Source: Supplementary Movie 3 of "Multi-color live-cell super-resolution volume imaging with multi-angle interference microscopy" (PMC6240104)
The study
The authors build a light microscope that combines TIRF structured illumination (for lateral detail) with evanescent illumination at many incident angles (for depth), and test it on fixed and living cultured cells, imaging only the layer within a few hundred nanometres of the coverslip.

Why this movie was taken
It is a live-cell test of the method. Mitochondria in a living, untreated U2OS cell are labelled with the dye Atto 647N (excited at about 640 nm). A single panel shows a reconstructed 3D volume in greyscale, seen obliquely inside a wire box of 17.264 × 17.264 µm (x, y) by 600 nm (z); grey signal is labelled mitochondria. Each volume was computed from images at ten incident angles, 50 ms exposure. The printed clock runs from 00:00 to 00:38; 20 frames, 2 s apart. Signal beyond the 600 nm depth is not shown, and the labels do not say which face of the box is the coverslip.

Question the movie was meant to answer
How do the shape, position and depth of individual mitochondria behave over time in a living cell?

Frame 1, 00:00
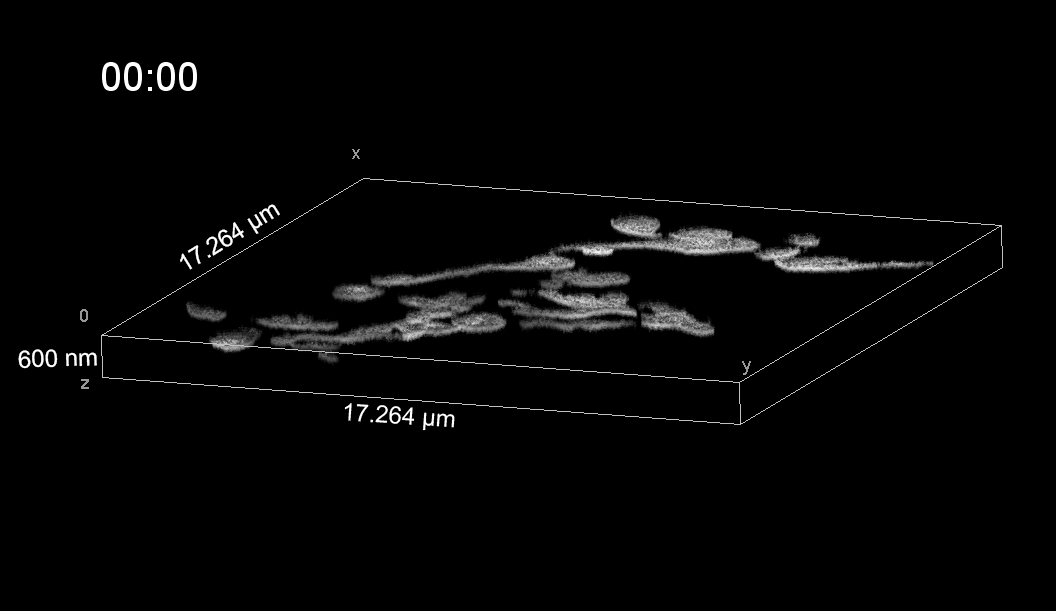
Mitochondria in this flat U2OS osteosarcoma cell make ATP across a folded inner membrane enclosed by a smooth outer one. From other work, motors coupled through Miro and TRAK pull them along microtubules, while tethers to ER and cytoskeleton hold them in place. Drp1 constricts and divides them, often at ER contacts; mitofusins and OPA1 fuse them. Over 38 s, tubules should have time to bend, slide or change depth, but only a few divisions or fusions are likely. The experiment asks how much of that motion runs along the cell base and how much toward or away from it.

At the start, the population mixes short, separate mitochondria with elongated tubules. One long, thin stretch leads into a much broader body, so calibre varies along what looks like a single organelle, though two overlapping mitochondria could look the same. Nearby, several tubules lie nearly parallel, probably following a shared microtubule track, and a narrow gap separates them from a neighbouring mitochondrion. That gap could mark two separate organelles, a recent division, or a bridge arching out of the 600 nm layer; one frame cannot decide. Likewise, the short oval pieces may be whole mitochondria or just the portions of longer ones that dip into this layer, so they do not by themselves indicate fragmentation or stress.

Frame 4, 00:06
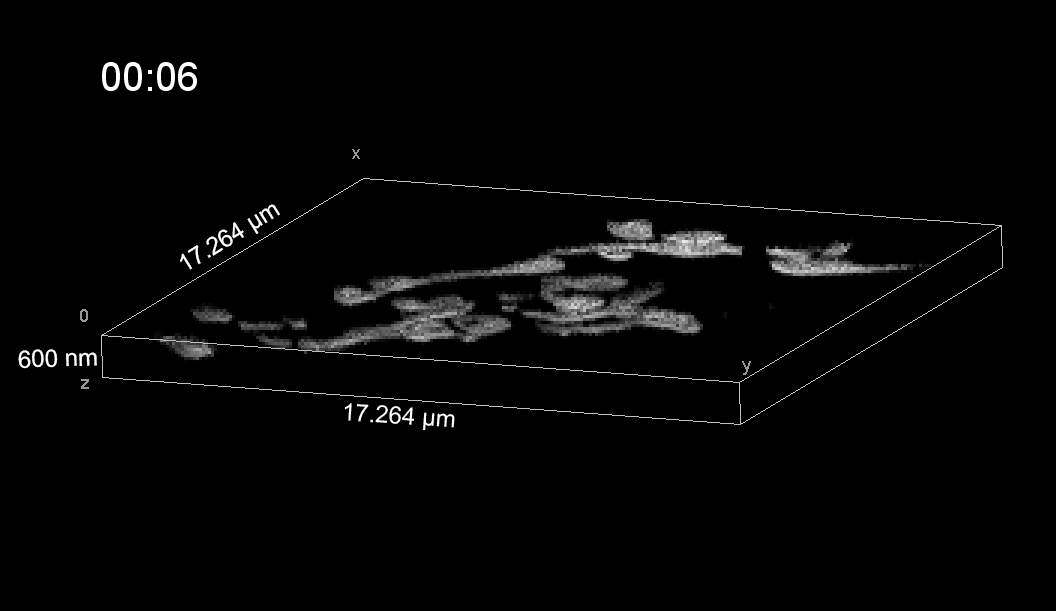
Mitochondria in the central cluster have closed the narrow gap seen at the start: the neighbour meets the parallel tubules by 00:02 and stays joined in outline through 00:06. That argues against the gap being a fresh division whose halves were separating. Sustained contact is compatible with docking or fusion, but one dye cannot show whether membranes or matrix have joined.

Beside this contact, a thin arm now angles off the cluster. Seen from above in the companion view of this field, a short stub is already there at 00:00; by 00:04 it is about 1 µm longer, and it persists. In other cells KIF5B extends and retracts thin tubules like this (PMC7478960), but the tip lies at a different depth from the body, so part of the gain could be a tubule tilting into the 600 nm layer.

Meanwhile, the broad body's far tip touches a small neighbouring mitochondrion at 00:02, then shortens, and a gap opens between them, through retraction or a change in depth. The long thin tubule barely moves, so forces probably act on individual mitochondria rather than the whole cell drifting. The coarser rendering now limits finer judgement.

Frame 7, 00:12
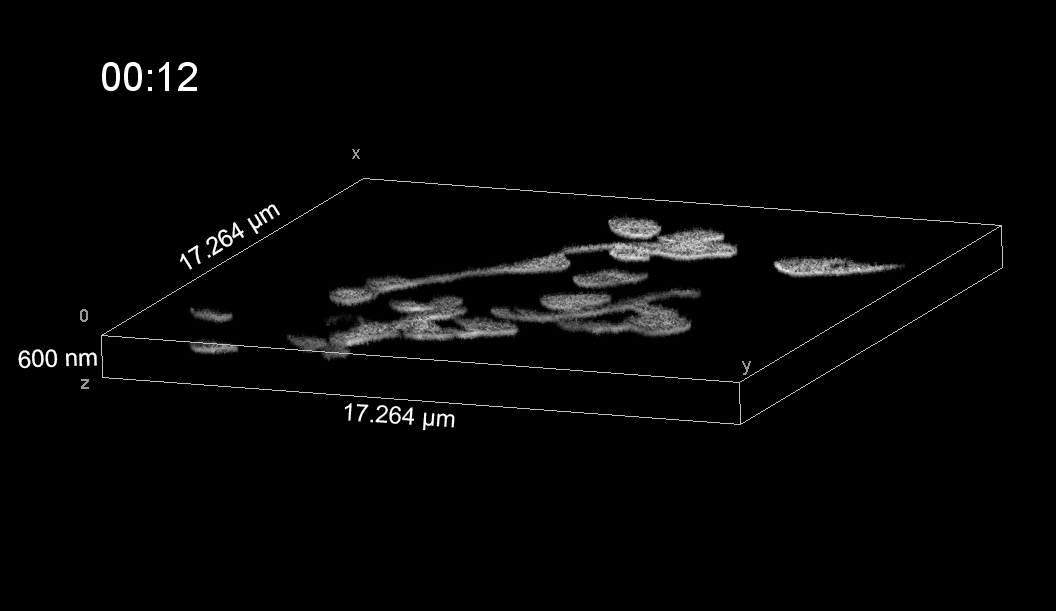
The thin arm from the central cluster is probably a mitochondrial tubule under motor pull. It barely advances until 00:08, then its tip gains roughly a micrometre by 00:10 and stays extended. That burst and pause fits kinesin pulling along a microtubule, but the new tip is faint at first, so a tubule sinking into the 600 nm layer remains possible. The cluster's blunt end meanwhile becomes shorter and rounder, perhaps as tension along it relaxes.

Two small mitochondria lying between the broad body and the isolated spindle leave their places; seen from above they are separate from the spindle, although obliquely they look like its side branch. One is gone by 00:10. The other shifts about 0.7 µm, lies ragged against the broad body's tip at 00:10 and is gone by 00:12, so it more likely tilted out of the layer than fused.

At the cell-base cluster, thin pieces beyond one end vanish, again more likely through depth change than breakdown in seconds. By 00:12 the cluster puts out a faint stalk, and a round mitochondrion at its other side touches it. The long tubule still holds its place, which suggests tethering.

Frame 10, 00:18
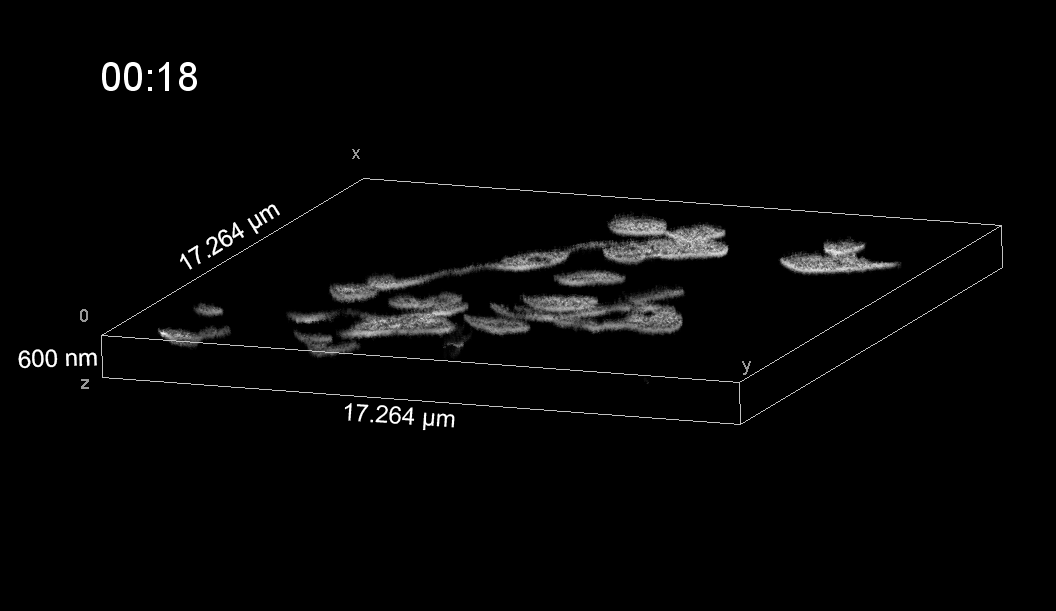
Mitochondria are meeting and parting near the coverslip. In the cell-base cluster, the round mitochondrion that touched its neighbour draws back by 00:14, leaving a gap of about 0.3 µm through 00:18. It was also separate before that contact, so a brief touch followed by retreat fits better than division. While apart, it forms a pointed end directed at the cluster. The cluster's faint stalk gains nearly 1 µm between 00:12 and 00:18, a pace motors can produce.

Two oval mitochondria flanking the broad body become linked by a narrow neck at 00:14 and remain linked at 00:18. This could be an early fusion, although membranes in close contact would look the same.

The isolated spindle regains a small neighbour by 00:14, which shortens to an oval. Obliquely it seems to press against the spindle, but from above a gap remains, so the contact is only overlap. Its return after an absence favours a change in depth. The central arm gives back roughly 0.4 µm by 00:14, then holds, so its extension was partly reversible, probably through motor slippage or elastic recoil. The long tubule remains in place.

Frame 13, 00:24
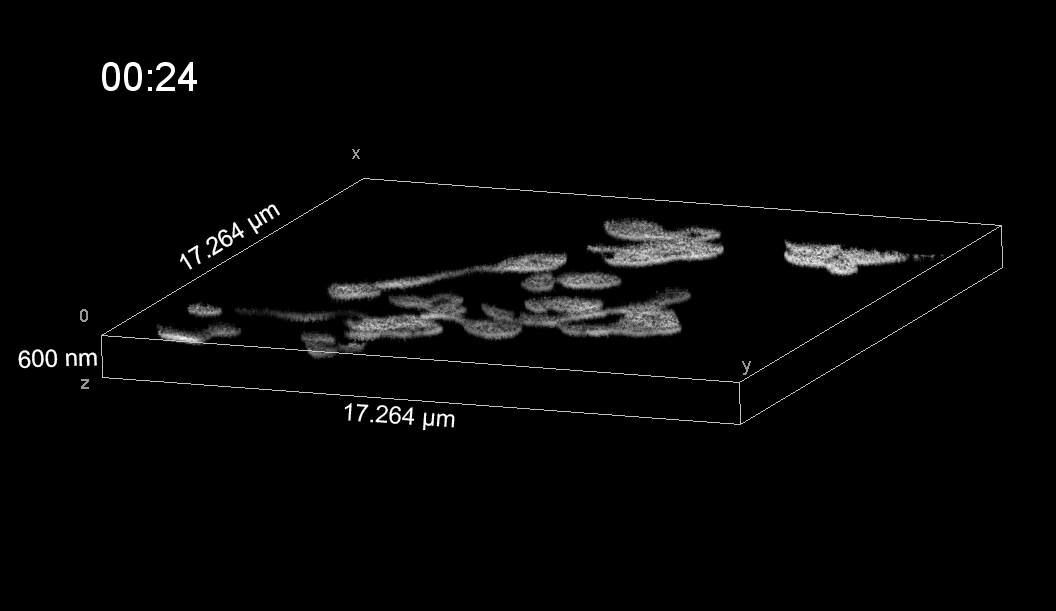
The long tubule has probably just divided from the broad body. Their thin bridge is intact at 00:20, broken by about 0.1 µm at 00:22 with a pointed stub on each side, and by 00:24 the gap is about 0.6 µm as the tubule's end blunts. Stubs that draw back fit scission of a stretched neck, typically by Drp1, better than a bridge simply rising out of the layer. It also supports the broad body and tubule having been one organelle.

Almost together with this break, the cell-base cluster's round mitochondrion probably joins its neighbour. Its pointed end reaches the cluster by 00:20 and forms a continuous stalk by 00:24, as expected of tip-to-side fusion, though one dye cannot show mixing. A small body beside the broken neck likewise merges in outline with the broad body from 00:20.

The cell-base cluster's faint thread gains over a micrometre by 00:22, then stops about 0.3 µm short of a neighbour. The spindle changes depth, from about 270 to 420 nm in the companion depth map, and so overlaps its side oval obliquely by 00:22 although the two remain apart from above. A thin, broken tail follows by 00:24. A small oval appears against another oval between tubule and cluster, more likely from another depth than by budding.

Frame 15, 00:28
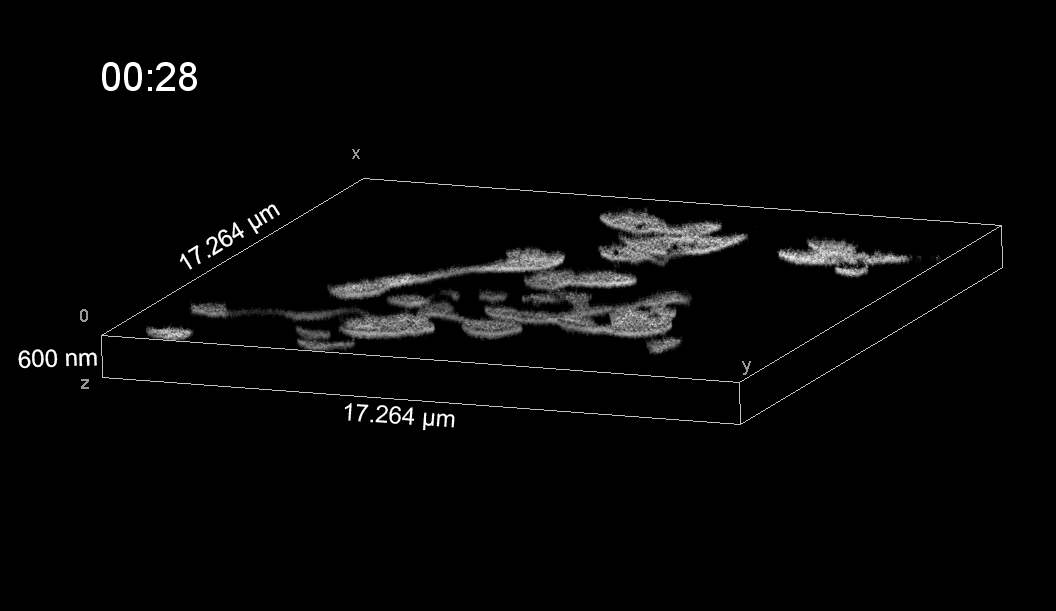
The thread from the cell-base cluster has probably docked with a neighbouring mitochondrion. It closes a gap of about 0.3 µm by 00:26, and the joined outline persists at 00:28. Tip-to-side or tip-to-tip contact is how mitofusins usually begin fusion, but neither membrane joining nor matrix mixing can be seen with one dye.

The long tubule and broad body stay apart, with a gap of about 0.8 µm at 00:28, and the broad body's pointed stub is drawn in, as expected when a cut neck relaxes. This strengthens the case for division at 00:22. The flanking pair changes depth by about 200 nm at 00:26 and the broad body follows at 00:28, while the tubule keeps its depth, so the two products of the break now behave separately; a switch in the depth calculation could exaggerate the step. The broad body's opposite end extends as its depth changes, so motor pull and tilting are both possible.

At the end of the long tubule, the two ovals form one continuous outline at 00:28, either by fusion or a link entering the layer. A small lobe that had lain against the spindle's other side separates. The spindle's tail vanishes and returns, consistent with depth change.

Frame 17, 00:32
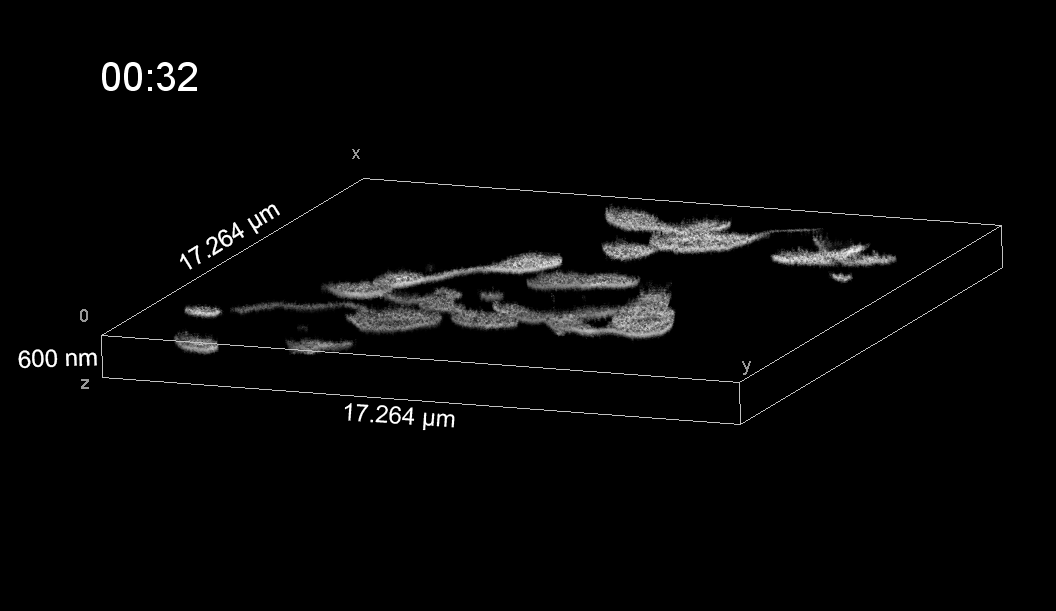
The broad body is probably being drawn out by a motor: a thin thread extends from its free end toward the spindle region, advancing about 1.8 µm between 00:30 and 00:32. Nearly 1 µm/s is a pace kinesin motors can reach in other systems, but the thread lies near the depth limit of the layer, so a pre-existing tubule coming into view would look the same. Its tip points at a small mitochondrion beside the spindle, still separated by a gap. At the broad body's other end, the small body that merged with it around 00:20 becomes set off again, and by 00:32 only a very narrow contact remains. That is compatible with a brief union now coming apart.

The cell-base thread still touches its neighbour at 00:30, but a gap of roughly 0.2–0.3 µm reopens by 00:32. The docking was therefore probably brief contact without stable fusion, unless the link changed depth.

The long tubule remains separate from the broad body, further supporting division at 00:22. The flanking pair stays linked, and its neck is broader than when it formed, which favours fusion over touching. The merged ovals become one smooth organelle, favouring continuity over overlap, while several small pieces vanish within 2 s, probably by leaving the layer.

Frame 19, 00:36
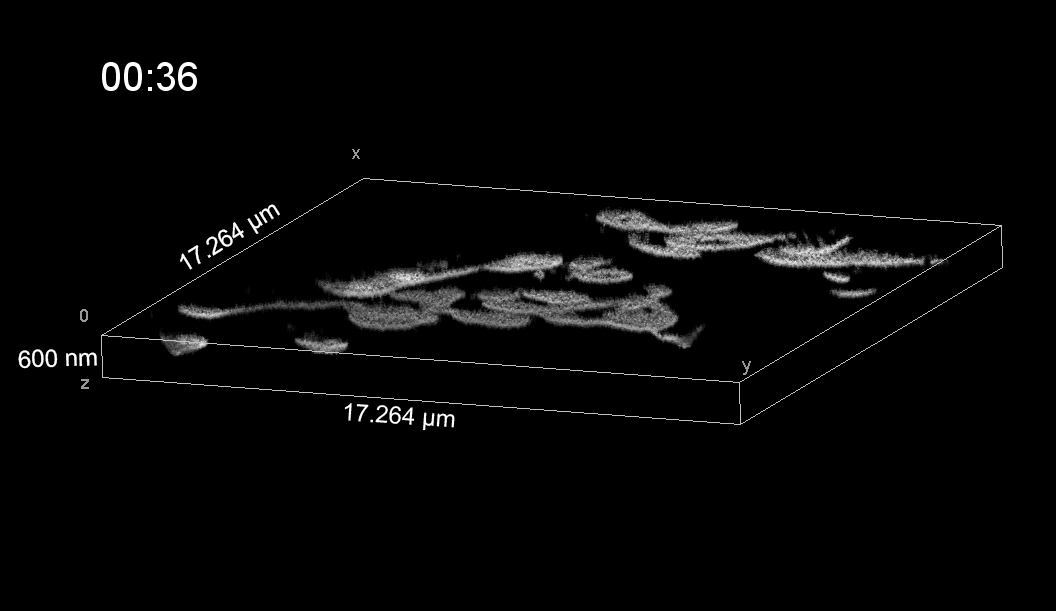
Mitochondria keep making contacts that mostly do not last. The small body beside the broad body, merged with it in outline since about 00:20, is about 0.2 µm away at 00:34 and remains a separate body at 00:36, overlapping the broad body only in the oblique view. Fusion followed by division would look like this; so would contact and withdrawal.

The organelle formed from the two ovals widens and seems to meet the long tubule's end at 00:34, but from above a narrow gap remains, so this is overlap rather than fusion. By 00:36 it is shorter, with a small piece left beside the tubule; scission or part of the organelle leaving the layer could explain that.

The cell-base thread meets its neighbour again at 00:36, so the two may touch repeatedly, or stay linked through a segment that drifts out of the layer. The broad body's thread breaks up and fades, suggesting recoil or a depth change. The flanking pair remains broadly joined. A faint process appears off the central cluster's rounded end at 00:34, about 0.5 µm long, and bends by 00:36; it is absent from the companion depth map, so motor-driven outgrowth is only a guess. The central cluster also changes depth at 00:36 while the long tubule does not.

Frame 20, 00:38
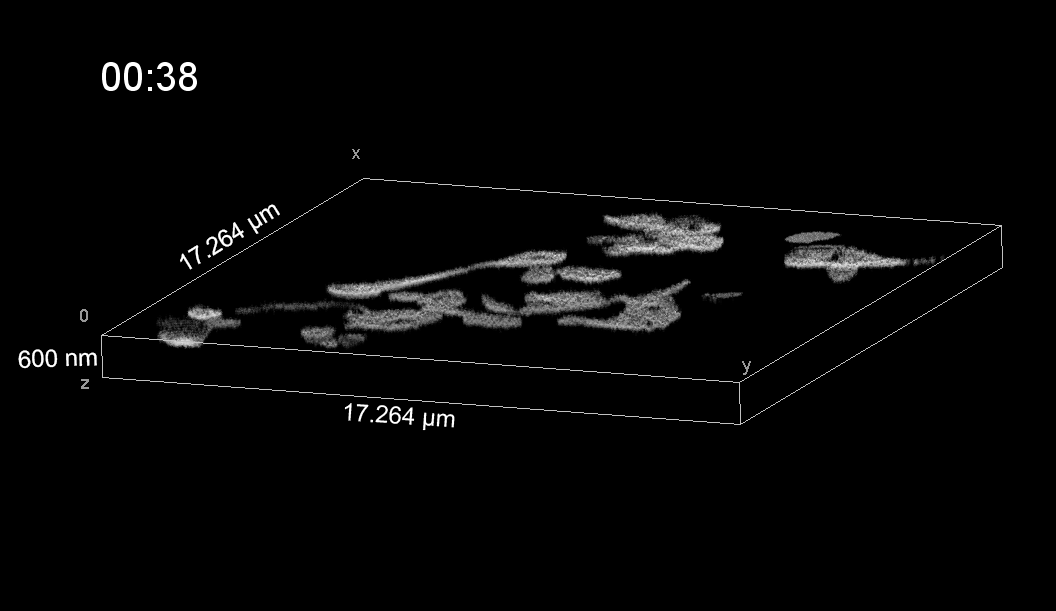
Mitochondria cannot be given a new reading at 00:38, because this volume is probably not an independent view of them. Their outlines from above, down to small internal holes, repeat those at 00:24 almost exactly: they overlap by 98%, whereas no two other consecutive views exceed about 73%. Living mitochondria that have parted, joined and changed shape for 14 s would not return together to such detail. The likeliest explanation is that the earlier lateral image was used again and combined with different depth values.

The apparent recoil of the broad body's thread, the return of the paired ovals and the broad body's pointed stub, the renewed gap at the cell-base thread and the central cluster's straight arm therefore say nothing about what the cell did after 00:36. The separate oval beside the spindle and the detached strand near the central cluster appear with the altered depth values and are equally uncertain.

The last usable evidence is from 00:36. There the long tubule and broad body had stayed apart for 14 s after their break, making division the best-supported separation. The flanking pair had stayed joined for 22 s through a widening neck, making it the best fusion candidate.

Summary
Mitochondria sit near this U2OS cell's coverslip as short bodies and tubules. From other work, motors pull them along microtubules, tethers hold them, Drp1 divides them and mitofusins and OPA1 fuse them. Here most mitochondria kept their neighbourhood, while their ends and contacts changed within seconds. The central cluster closed a gap with its neighbour by 00:02 and extended an arm by about 1 µm at 00:08–00:10, then partly drew it back. A thin bridge between the long tubule and broad body was intact at 00:20, broken at 00:22 and still open at 00:36, which makes it the likeliest division. Two joins lasted: the pair flanking the broad body linked at 00:14 through a neck that later widened, and a round mitochondrion reached the cell-base cluster at 00:20–00:24 through a stalk that persisted. Other contacts were brief: a small body merged with the broad body from 00:20 and was apart at 00:34, and the cell-base thread repeatedly touched and left its neighbour from 00:26. Small pieces came and went, probably by changing depth. The 00:38 volume repeats the outlines of 00:24 and is not used.

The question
The movie answers this largely for shape and position, and partly for depth. Individual mitochondria lengthen, shorten and change outline within 2–4 s, as at 00:08–00:10, 00:20–00:24 and 00:30–00:34. The long tubule and most bodies shift little, while thin processes move by a micrometre or more. The companion depth map and matching shifts in this view show the spindle changing depth by about 150 nm at 00:20–00:24, the flanking pair by about 200 nm at 00:26 and the broad body by about 240 nm at 00:28, while the long tubule stays near its level. The direction is probably away from the coverslip, but the coverslip face is unmarked. Most of these steps are abrupt, and the whole field jumps and returns at 00:18, so errors in the depth calculation are not excluded. Anything beyond 600 nm is lost. One cell over 36 s cannot give typical rates.

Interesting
First, the probable division broke a thin neck while the wider parts stayed close, and the two products then differed in depth. Pulling force can drive division of thin tubules, and this type makes up about 7–14% of spontaneous divisions in cultured lines including U2OS (PMC10998583), so tension may have assisted here. I am moderately confident of the division, less so of the force. Labelled Drp1 and ER, plus a photoactivatable matrix marker to test continuity, would decide.

Second, lasting and brief joins occurred side by side within 38 s. Fusion quickly followed by division is known in other cells (PMC3359327), so the small body and the cell-base thread may have exchanged contents briefly, or may only have touched; I am unsure. Photoactivating one matrix and watching for transfer, with and without mitofusins, would distinguish these, if a deeper volume excludes a hidden link.

Third, depth changed in one region after another: the spindle, the flanking pair, the broad body, the cell-base cluster by 00:32 and the central cluster at 00:36. A slow local lifting of the cell base or cytoskeleton could do this, as could fading signal or a drift in focus. My confidence in a biological cause is low. Imaging fixed mitochondria the same way, with a membrane label or beads as a depth reference, would test it.

